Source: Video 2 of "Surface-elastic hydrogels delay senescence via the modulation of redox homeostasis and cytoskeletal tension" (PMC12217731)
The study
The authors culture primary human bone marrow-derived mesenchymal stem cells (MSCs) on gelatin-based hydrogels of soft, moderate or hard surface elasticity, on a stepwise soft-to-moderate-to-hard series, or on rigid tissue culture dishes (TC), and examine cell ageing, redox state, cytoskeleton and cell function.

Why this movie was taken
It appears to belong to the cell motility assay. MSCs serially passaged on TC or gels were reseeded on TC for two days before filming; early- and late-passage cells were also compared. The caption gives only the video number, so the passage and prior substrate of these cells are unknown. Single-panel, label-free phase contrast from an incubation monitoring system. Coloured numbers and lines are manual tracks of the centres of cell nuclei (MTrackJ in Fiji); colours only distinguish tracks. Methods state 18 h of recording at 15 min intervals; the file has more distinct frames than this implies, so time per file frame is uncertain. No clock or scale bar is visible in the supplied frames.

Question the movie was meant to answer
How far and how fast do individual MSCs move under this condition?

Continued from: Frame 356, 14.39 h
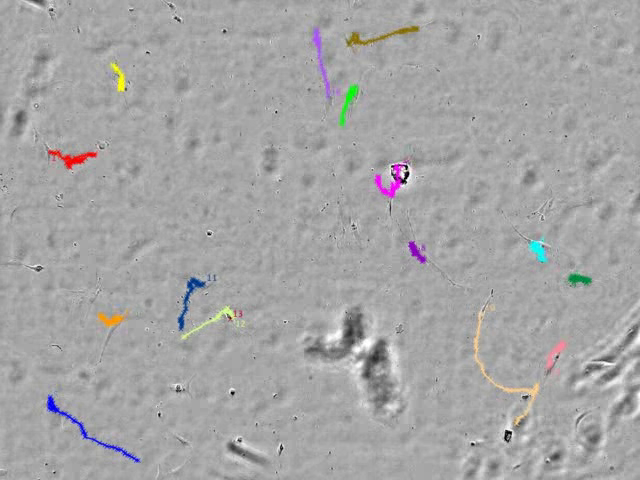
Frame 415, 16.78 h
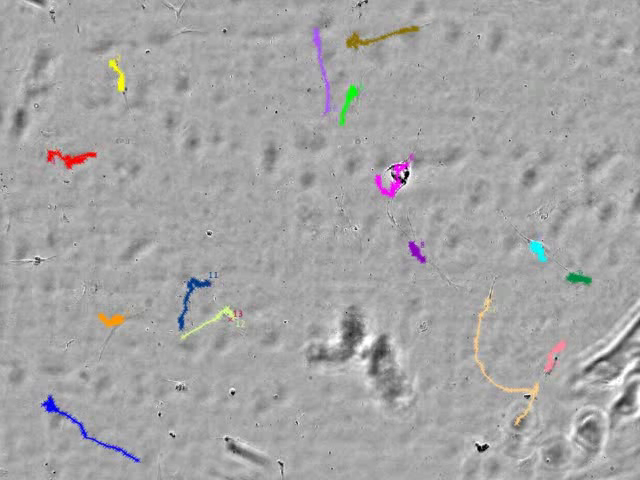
Cell 16's front splits, and the two cells on either side of the large dark debris's lower edge come together. Cell 16 advances along its old line, mostly in the first half, then slows as two thin arms spread apart ahead of its nucleus. Two fronts pulling in different directions would hold the nucleus between them, so this slowing may be a contest that is not yet decided.

Cell 6's downward process meets one of cell 8's two near arms by about 15 h and stays continuous with it. Contact is likely, though phase contrast cannot separate touching from overlapping, and neither process collapses.

Cell 10 is probably no longer pulling its nucleus steadily. The nucleus creeps up behind its narrow process during the first half, then stalls with only small jitter, while the process tip reaches slightly farther past the end of cell 8's long process. Protrusion at the front thus continues while forward pull weakens or the rear holds on. A gap to cell 8 remains and the front neither collapses nor turns away, so contact inhibition still lacks support.

Cells 1 and 5 add only small steps, and cell 8's nucleus keeps its place. The dark debris near the bottom edge shifts and turns as the suspended material beside it rearranges, so it was not firmly fixed to the dish.

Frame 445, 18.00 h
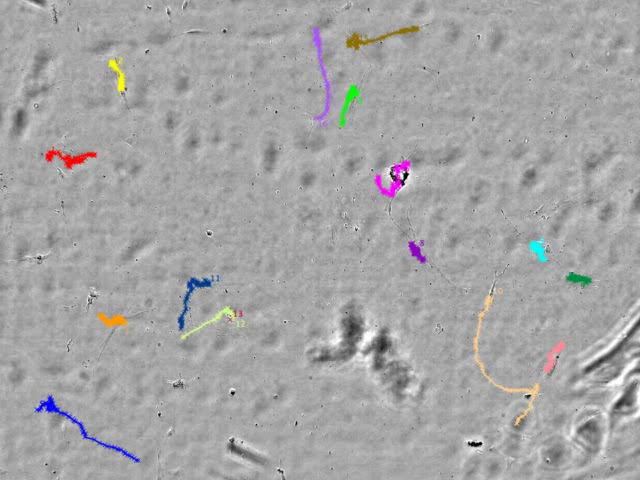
Cell 16 resolves its split front: its nucleus swings sharply sideways toward one of the two arms, with most of the turn in the second half, and new fine processes spread beyond it on that side. The winning arm probably gained grip while the other let go, so its long-held direction ends in a choice between two fronts. Cell 5, which has travelled far, also leaves its parking place with a short step, mostly around mid-interval. No nearby cell is seen pushing either one, which fits independent repolarisation.

Cell 10's narrow process reaches farther beyond cell 8's tip and forks at its end while its nucleus barely advances, so protrusion is again outpacing forward pull. Poor rear release or weak front grip could cause this lag, and phase contrast cannot separate them. The two cells still show a gap, and cell 10's front keeps growing, arguing against contact-induced collapse.

Cell 6's process stays continuous with one of cell 8's arms, and cell 8's nucleus still does not move. Cell 11 barely moves. The dark debris near the bottom edge shifts and turns again, confirming that it is loose.

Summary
Each MSC moves as a unit: a front, presumably driven by actin, grips the dish, contraction pulls the nucleus forward, and the rear releases. In this sparse culture cells mostly acted independently, at changing speeds. Cell 12 made a straight run that faded after 2.27 h. Cell 5 ran straight until about 4.4 h, turned sharply with no clear stop, bent back, and went on at a little over half its first pace until about 9.8 h. Cell 10 ran, rounded up and divided at about 4.3 h. Its daughters left in opposite directions: the tracked one made the longest run, curving past cell 8's tip (7.58-18.00 h), while the untracked sister soon stopped and spread. An untracked cell at the bottom edge probably also divided at about 9.5 h. Cell 16 left a pause by 9.77 h, held one line, split its front in two at about 15.5 h, and turned toward one arm by 18.00 h. Cell 8 stayed stretched between opposite processes, probably with balanced traction, and cell 6's process met it from about 15 h.

Cell 11 crept sideways after 10.50 h. Tracks 12 and 13 do not change after about 8.7 h, so they cannot show whether that cell stayed still.

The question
The movie answers this partly. It ranks relative distances well: track 10 has the longest path, a little over a quarter of the field width, followed by cells 5 and 16 at nearly a fifth. But track 10 joins a mother's path (about 7% of field width) to one daughter's (about 20%), and includes the stop for division, so it is not one cell's journey. Cell 8's net shift is about one-seventh of track 10's, and cells 7 and 9 also moved little. Curved paths exceed net displacement, so the two measures must be separated. The picture updates every six file frames, about 74 samples in all, which agrees with 18 h at 15 min. Speeds in field widths per hour are therefore usable, but without a scale bar I cannot give micrometres per hour. Jitter inflates the path length of still cells, and the unknown passage and prior substrate prevent linking speed to ageing or elasticity.

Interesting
Cell 10's sharp corner is a division. Cells in general dismantle adhesions and round up before mitosis (PMC6122981), which explains its stop, and its daughters left roughly along the division axis. Division also shows that this cell was still cycling. I am confident of the division, less so that its axis set the later direction. Tracking both daughters with a nuclear marker, over many divisions, would test this.

Cell 16 shows a turn resolved between two visible arms: it slowed while both were extended, then moved toward one. I am fairly sure of the sequence, but not of the mechanism. Imaging active Rac and F-actin every minute could show which arm is favoured before the nucleus turns.

Cell 8 kept long processes on both sides with almost no net movement. Balanced grip would explain this; senescence or weak contractility are alternatives. I am confident of the immobility, less so of the cause. Traction force microscopy, laser cutting of one process, and later senescence staining of the same cell would separate these.

Cell 6 spread against the large dark debris, which shifted toward it early and then stayed near the same place. The cell may have pulled and held the debris, or the medium may have moved it by chance. My confidence is low. Seeding adhesive and non-adhesive beads near cells, with controlled medium movement, would test this.

